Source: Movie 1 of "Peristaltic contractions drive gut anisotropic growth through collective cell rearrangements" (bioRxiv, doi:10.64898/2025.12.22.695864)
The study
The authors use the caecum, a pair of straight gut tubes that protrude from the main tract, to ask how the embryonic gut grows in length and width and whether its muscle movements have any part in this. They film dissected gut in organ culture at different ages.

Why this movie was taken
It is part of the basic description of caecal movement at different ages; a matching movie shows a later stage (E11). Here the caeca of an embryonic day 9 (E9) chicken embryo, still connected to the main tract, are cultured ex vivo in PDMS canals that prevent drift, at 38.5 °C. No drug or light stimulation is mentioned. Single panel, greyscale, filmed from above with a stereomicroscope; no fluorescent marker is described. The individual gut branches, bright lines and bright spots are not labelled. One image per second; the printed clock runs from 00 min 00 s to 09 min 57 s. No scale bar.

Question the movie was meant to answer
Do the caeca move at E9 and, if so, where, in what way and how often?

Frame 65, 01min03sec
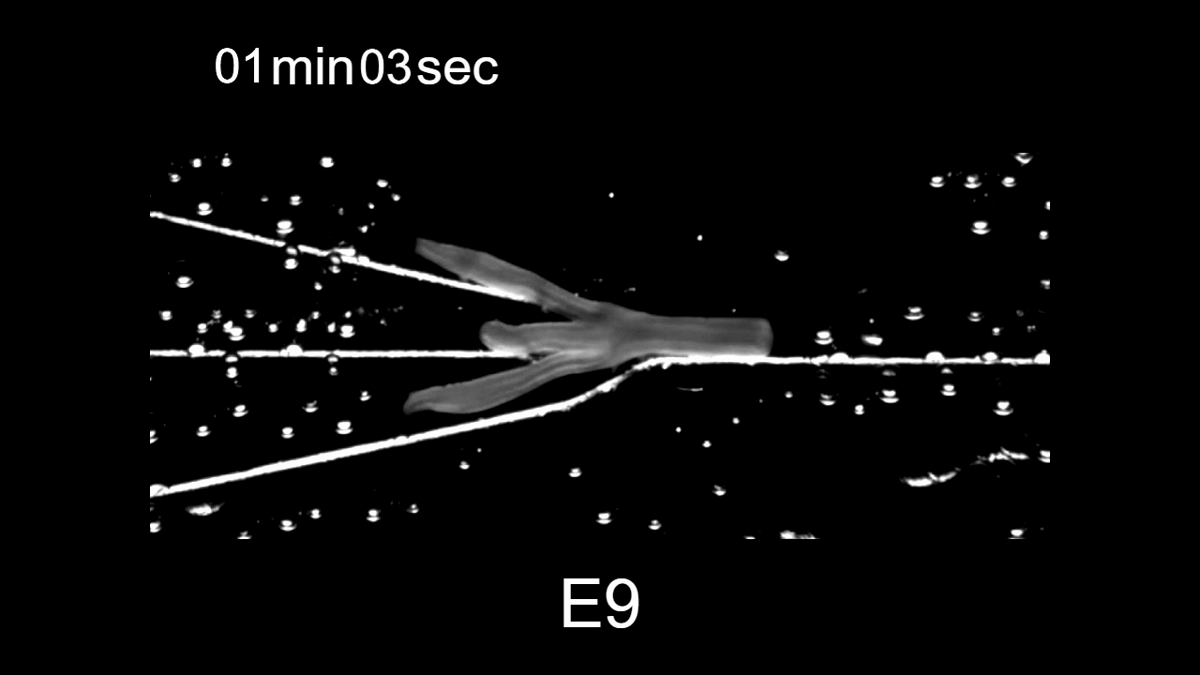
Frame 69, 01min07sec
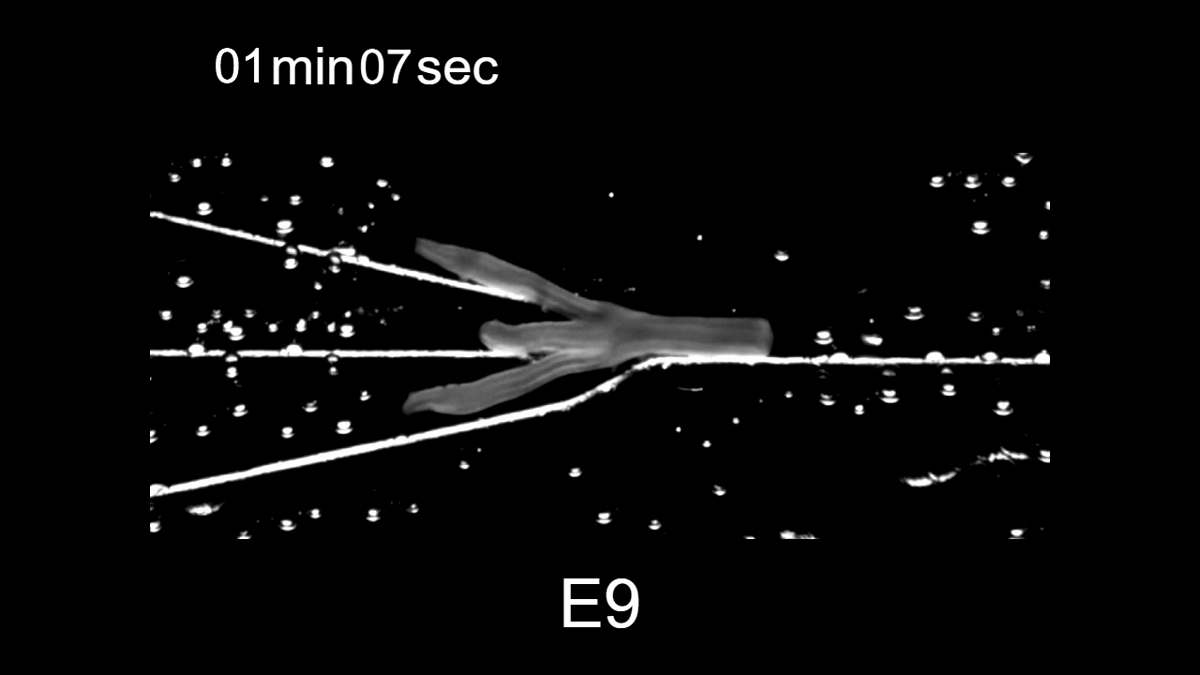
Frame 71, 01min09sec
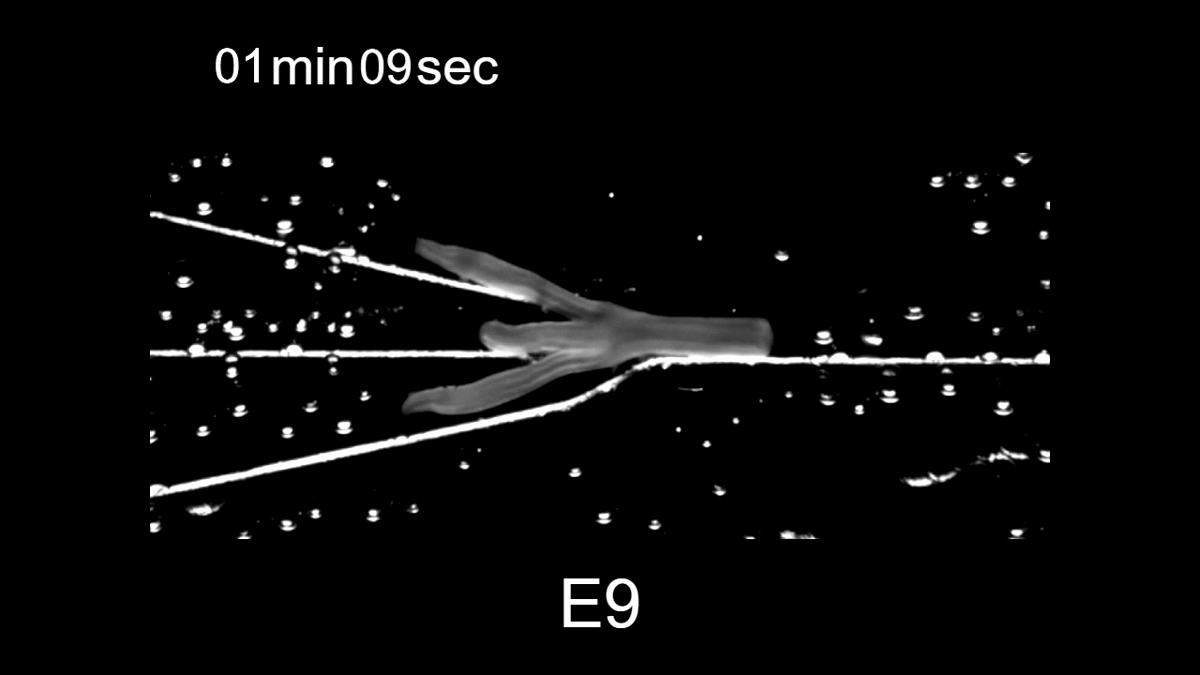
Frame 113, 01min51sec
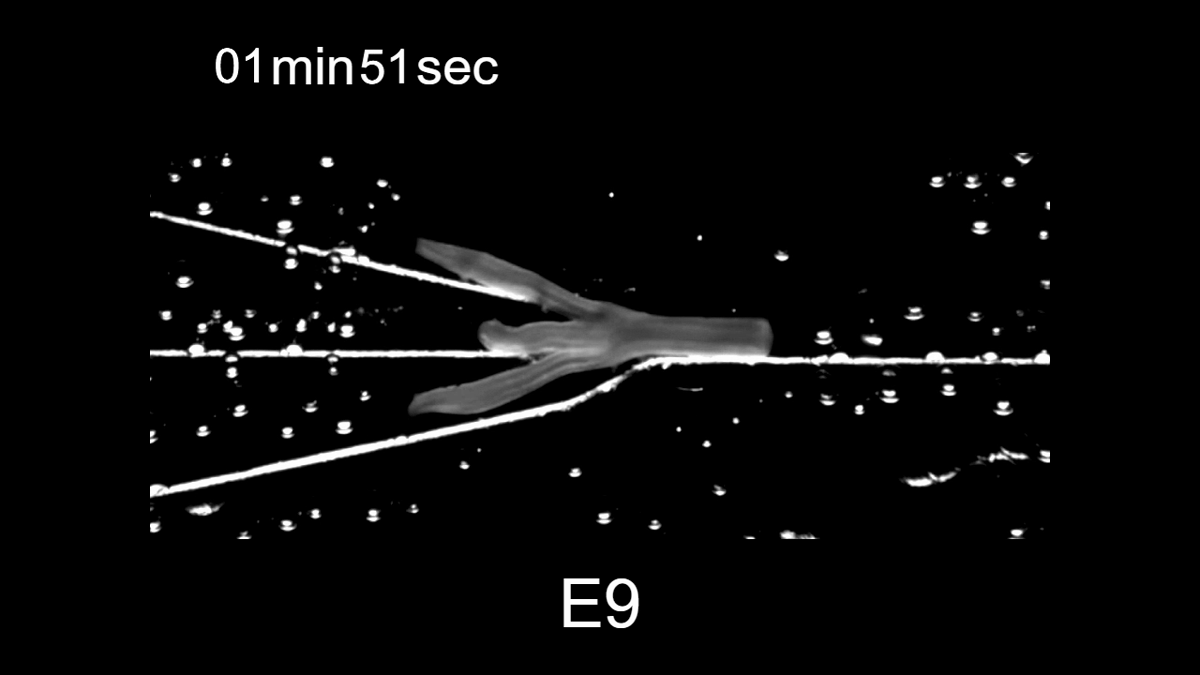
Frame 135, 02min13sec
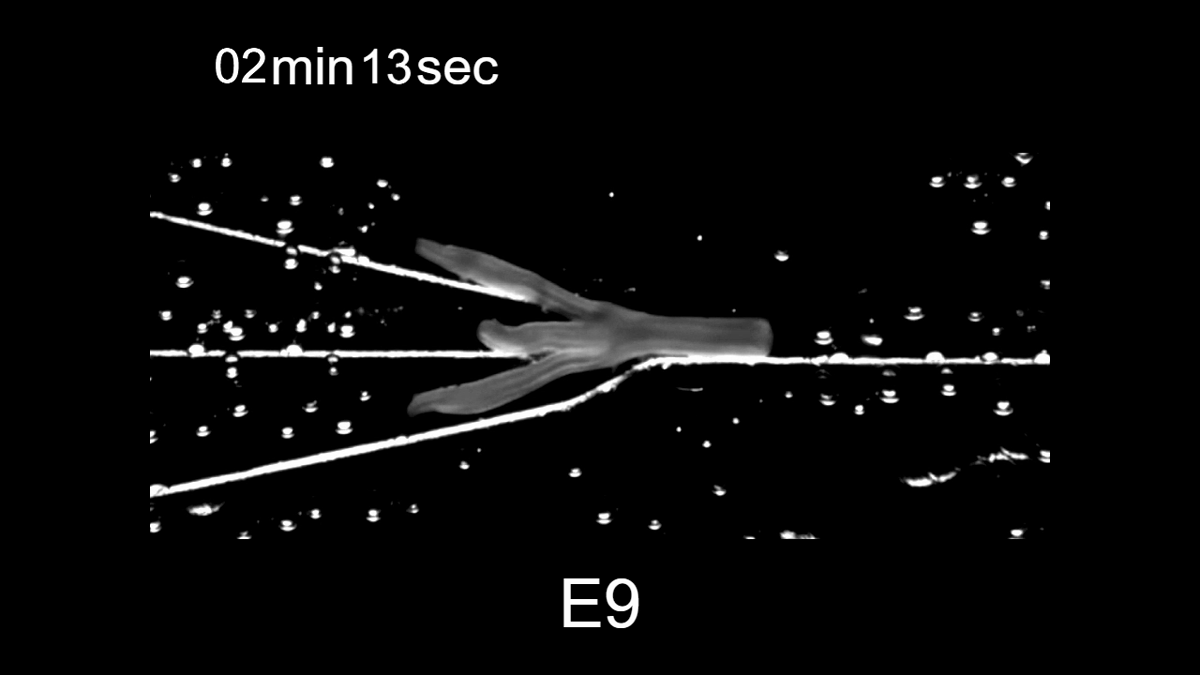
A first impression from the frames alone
Each circular wave transiently lengthens the caecum, whichever way it travels; only the fast run does so strongly. The blind end is carried outward by up to about a fifth of a caecal width while keeping its own width. This happens with outward waves (peaks near 01:12 and 06:31) and inward waves (peaks near 02:37, 03:37, 04:32, 05:37 and 08:51), and barely at all while the ring creeps near the tip. Narrowing at constant tissue volume would do this without longitudinal muscle. A possible further rule, which is inference: if each point stays contracted for a similar few seconds, a fast wave holds a longer stretch contracted at once and so lengthens the organ more than a slow one. Conduction speed, and not only squeeze depth, would then set the axial stretch. This matters for whether movements contribute to growth in length.

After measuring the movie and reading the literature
Squeezing waves briefly lengthen the embryonic chick caecum
In one filmed chick caecum, all seven waves of circular squeezing made the blind tube about 3% longer for some seconds, whichever way the wave ran; this kind of lengthening was already known in other parts of the embryonic gut.

Two tests this claim needs could not be run. Depth was not filmed, so conservation of tissue volume is inferred; and wave speed was never varied at a fixed site, so its role is untested. The direction and creep/run findings rest on one caecum.

The chick caecum at E9 is a blind tube carrying travelling rings of circular contraction. In the lower caecum of Movie 1 the blind end moved outward in 7 of 7 waves, two outward and five inward, by about 5-7 px (about 3% of length; noise 0.2 px), keeping its own width. In 5 of 5 inward waves the run added more than the creep, but in 2 of 5 the creep added about 2.7 px, so 'barely at all' is too strong.

Swing or pull is not the cause as far as could be measured. The centreline lengthened as much as the tip advanced in the four measurable waves; three could not be computed. Ileum and hindgut ends moved little. In 5 of 5 inward waves the proximal wall was still while distal tissue was already 3-6 px out; outward waves showed the reverse order, at low correlation. The central zone could not be tracked.

Summed narrowing predicts 5.2-6.6 px; 5.4-7.3 px was seen. The fit is not perfect: in the last wave predicted gain doubled during the creep while the tip stayed flat, and outward slopes are below one. A control fragment lengthened in 5 of 5 contractions, by less than half of what constant volume would give; a nifedipine fragment never did. Light evoked lengthening in 9 of 9 pulses. E11 and whole E10 caeca were consistent but not one-to-one.

Self-squeezing is the best reading, and it is known: Chevalier et al. measured and modelled it in duodenum and credit Khalipina et al. 2019 with whole-gut lengthening. I could not open the latter. The source paper cites it and mentions cyclic strain but plots no momentary length. What is left as new is a case: the E9 caecum, both directions.

The further idea, that a fast ring stretches more because more wall is contracted at once, is only partly supported. Pooled, tip advance follows contracted length (0.93) better than depth (0.56), but in both outward waves depth does as well or better. Creeping distal sites stay contracted 11-28 s in most cases, not a similar few seconds, and slow motion and distal position coincide. In the light-pulse train lengthening falls with squeeze depth. Any contribution to growth is untested here.

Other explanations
1. Lumen fluid driven into the blind end inflates it. For: width at fixed u=170-185 rises up to 15% at peaks in waves 158 and 219. Against: tip-frame width is nearly constant; inward waves do it too; open-ended fragments lengthen. Lumen pressure was not measured. About 7% as main cause; a contribution is not excluded.
2. Unbending, tilt or swing. For: dark, perhaps out-of-focus tip; sideways shift of 4.7 px in wave 393, one of the waves whose centreline length could not be computed. Against: path length grows as much as the straight advance in 4 of 4 measurable waves; displacement along the tube follows the ring. Tilt out of plane is not measurable. About 3%.
3. Pull or push from the junction. Against: small end movements, and u=84 still in 5 of 5 inward waves while the tip is out. About 1%.
4. Relaxing longitudinal muscle. Against: no aligned longitudinal layer reported at E10; rise locked to the ring. Not tested by drug. About 1%.
5. For creep against run: position, not speed. Creep is in the distal third, run in the proximal two thirds, so regional stiffness or lumen size could set the gain. Wave 535, creeping over u 160-140 without gain, speaks partly against it, but it is one wave. As likely as the speed reading, about 50%.

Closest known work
Nearest, opened: PMC8206791, Chevalier et al. 2021. In E14 chick duodenum circular contractions gave 28% transverse and 18% longitudinal strain (16 contractions, 6 guts; ratio 0.27-1.35), explained by a finite-element model; the same was seen qualitatively at E12. It states that Khalipina et al. 2019 (J R Soc Interface 16:20190484) showed circular contractions lengthen the whole intestine by a Poisson effect. Same: phenomenon, mechanism, proposed link to growth. Left as new: caecum at E9, both wave directions, and the creep/run comparison, all in one caecum.
Khalipina et al. 2019: not opened (two searches did not return it); known only through PMC8206791 and the source citation, so it may already contain the contracted-length idea.
PMC5319669, opened in passages: Chevalier 2017, caecal motility from E9, wave speed and amplitude; no transient lengthening in the passages returned.
PMC11903454, opened in passages: same Kyoto group, origins of caecal waves; no lengthening in the passages returned.
PMC5900429: title and abstract only, video mapping of diameter and longitudinal strain.

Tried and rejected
Two notches on the inner edge (u~147, 159) as tissue marks: they stay fixed while tissue moves, so not used. Texture registration at u~128-165: biased by these and by frozen compression blocks. Projected volume beyond a fixed u rises 0.9-2.4% at peaks in the events printed, but tissue crosses the boundary, so it does not test conservation. Rolling-maximum narrowing: too noisy. Centreline length failed in 3 of 7 waves. Peak gain against mean wave speed: too little range to test. Movie 3 cut end: jumps with threshold. Movie 9 pre-light spread: contaminated by title frames, not quoted. First crop missed the caecum.

